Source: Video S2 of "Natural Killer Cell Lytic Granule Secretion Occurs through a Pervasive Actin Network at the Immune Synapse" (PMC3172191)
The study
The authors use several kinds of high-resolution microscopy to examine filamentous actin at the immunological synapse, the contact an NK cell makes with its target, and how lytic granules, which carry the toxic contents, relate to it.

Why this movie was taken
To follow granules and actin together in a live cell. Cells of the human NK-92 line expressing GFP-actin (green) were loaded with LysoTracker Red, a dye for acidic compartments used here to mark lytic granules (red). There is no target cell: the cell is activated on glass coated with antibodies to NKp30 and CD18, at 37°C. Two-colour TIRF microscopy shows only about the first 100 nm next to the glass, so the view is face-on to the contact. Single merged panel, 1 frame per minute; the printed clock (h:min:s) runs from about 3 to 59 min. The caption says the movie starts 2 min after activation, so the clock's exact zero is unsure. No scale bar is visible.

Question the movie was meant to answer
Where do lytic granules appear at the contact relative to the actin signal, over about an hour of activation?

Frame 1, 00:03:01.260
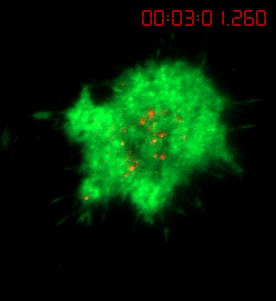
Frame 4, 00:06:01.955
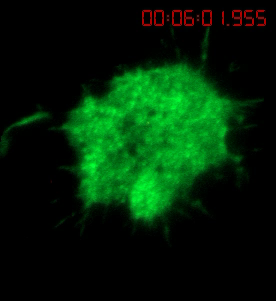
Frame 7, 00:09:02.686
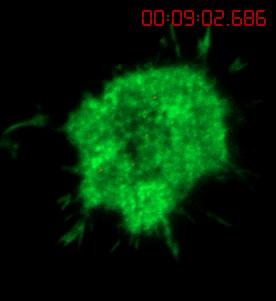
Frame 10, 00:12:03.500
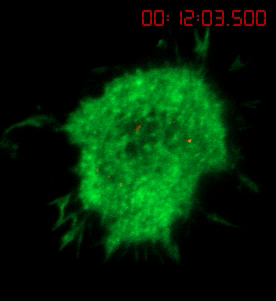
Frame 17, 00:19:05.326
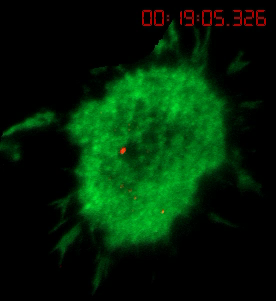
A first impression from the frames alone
The acidic compartments at the membrane almost all disappear in the first minutes, then only a few return. Seen: many bright and faint LysoTracker compartments at 3 min, fewer at 4, essentially none at 6 min in a sharply focused frame, and small ones again by 9 min. GFP-actin becomes nearly even across the contact at the same time. Their return argues against bleaching alone. Known from other work: NK granules converge on the microtubule-organizing centre soon after activation. Inference: the cell first pulls granules out of the evanescent zone, or a newly even mesh displaces them, before a later and sparser delivery. The alternatives are early secretion and loss of acidity.

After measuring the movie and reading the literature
Killer cells briefly lose granules from contact
In two of two filmed natural killer cells spreading on activating glass, nearly all the dye-marked acidic granules near the glass faded from view within a few minutes, before a clear secretion signal, and a sparser set of bright ones built up over the following tens of minutes; why they fade is untested.

What would settle the cause is missing here: depth imaging, a pH-independent granule label, non-activating glass and controlled light exposure. What follows separates what is seen in two of two cells from what is guessed.

An NK-92 cell landing on activating glass starts with many acidic granules within reach of the evanescent field. In Video S2 almost all vanish in three minutes: spots fall 34, 24, 7, 1 between clock 3 and 6 min, and red signal falls over 60-fold. The emptiest frame is in focus; heavy artificial blurring of frame 1 still leaves 12 spots. The small return at 9 min depends partly on refocusing. A solid return, in fewer and brighter spots, builds from 12 to 31 min.

Video S4, a second cell without GFP-actin, does the same: red drops about 80-fold between clock 2 and 7 min, then about half returns. Its fusion reporter shows no clear green during the loss, and stronger signals start near 11 min. Bulk enzyme release is about 3% at 10 min. Early secretion is unlikely.

Bleaching is the serious rival. The return does not argue against it, because granules arriving from deeper would be unbleached, and faint specks outside the cell fade too. Against it, later spots stay visible for 14 to 31 frames after dye washout, the S3 granule loses only about a third of its thresholded red in 31 frames, and the early loss is five-fold per minute. Clipping and unrecorded early light leave it open. Weak sectioning in a settling cell may contribute.

My best reading, at about 60%, is that granules leave the zone near the membrane. Why is not shown. In other cells, actin fills the contact at about 3-7 min (Video S1, Figure S2), so a new sheet might lift them. Yet in this movie actin is already bright and nearly even at the start and its mean does not rise. Convergence on a distant centrosome is equally possible, but the in-plane spread of red barely contracts.

I found no report in the paper. Figure 2A starts at '10 min' and Figure S6A at 8 min, after the loss; Figures 3, S3-S5 and S7 were judged from captions. The nearest work has granules reaching the CTL synapse after 6 min and microtubules leaving the TIRF field as actin recovers; resting NK cells already hold granules there. Only the loss of that starting pool, in two cells, is left as new.

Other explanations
(1) Photobleaching or dye loss, about 22% as main cause; cannot be excluded. For: near-monotonic decay soon after first exposure in 2 of 2 cells; faint off-cell specks also vanish (8, 3, 2, 1, 0), though at changing positions; granules arriving from deeper would be unbleached, so the return does NOT exclude bleaching, contrary to the first reader; one later spot roughly halves over frames 13-18 (8,324 > 4,272) before rising again. Against: 5-fold per min loss early versus spots visible for 14 and 31 frames later (identity assigned by nearest maximum); the single S3 granule keeps about two thirds of its thresholded red over its first 31 frames (11,831 > 8,037; mean 30 > 13); GFP falls only about 9% in frames 1-4. Caveat: late spots are clipped and early focusing light or laser settings are unrecorded. (2) Settling/TIRF geometry: S4 begins as diffuse red over the whole footprint, as weak optical sectioning would give; about 12%, overlapping with displacement. (3) Defocus alone <3%. (4) Early secretion about 2%. (5) Acidity loss without fusion about 2%: should light pHluorin if luminal, but the text puts the tag on the cytoplasmic tail, so (4) and (5) are not fully closed.

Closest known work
Nearest opened: PMC4448150 (passages): CTLs; granules gather on the moving centrosome by 2.5 min and reach the synapse after 6 min; microtubules leave the TIRF field as actin recovers at 15 min. Same: timing of arrival, and exit from the TIRF field as actin accumulates. Differs: T cells; no starting pool of membrane-near granules that is lost. Left as new: only the loss of that starting pool in NK-92 cells, 2 of 2. PMC5835143 (opened, passages): NK-92 on the same antibodies with LysoTracker; dense actin mesh within 5 min, exocytosis from 15 min; T cells already have maximal granule signal by 2 min; no early loss in passages read (its supplementary figures not seen). PMC2943471 (opened, passages): resting NK cells already hold granules in the evanescent field (9.1 acidic compartments per mouse cell), which explains the starting pool; no activation time course. PMC9088006 (opened, review passages): rapid convergence on the centrosome. PMC4546685 (opened, passages): CTL granules dwell seconds to minutes in TIRF. PMC5995607 (opened, no matching passage). PMC3172219, PMC11844255 abstracts only. Mentlik 2010 and Hsu 2016 seen only as references; they may hold relevant time courses.

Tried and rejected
Artificial blur as focus control: rejects defocus for the loss but weakens the exact timing of the return. Single-spot decay early: most early bright spots vanish or move within 1-2 frames, so decay at 1/min is not interpretable. Off-cell specks as bleaching control: positions change each frame, so unusable, though their fading agrees with bleaching. In-plane convergence: no clear shrinkage. Actin evening as a coincident event in this movie: not supported. Searches on early TIRF loss, departure/return and LysoTracker bleaching found no matching report, in titles/abstracts of open papers only.

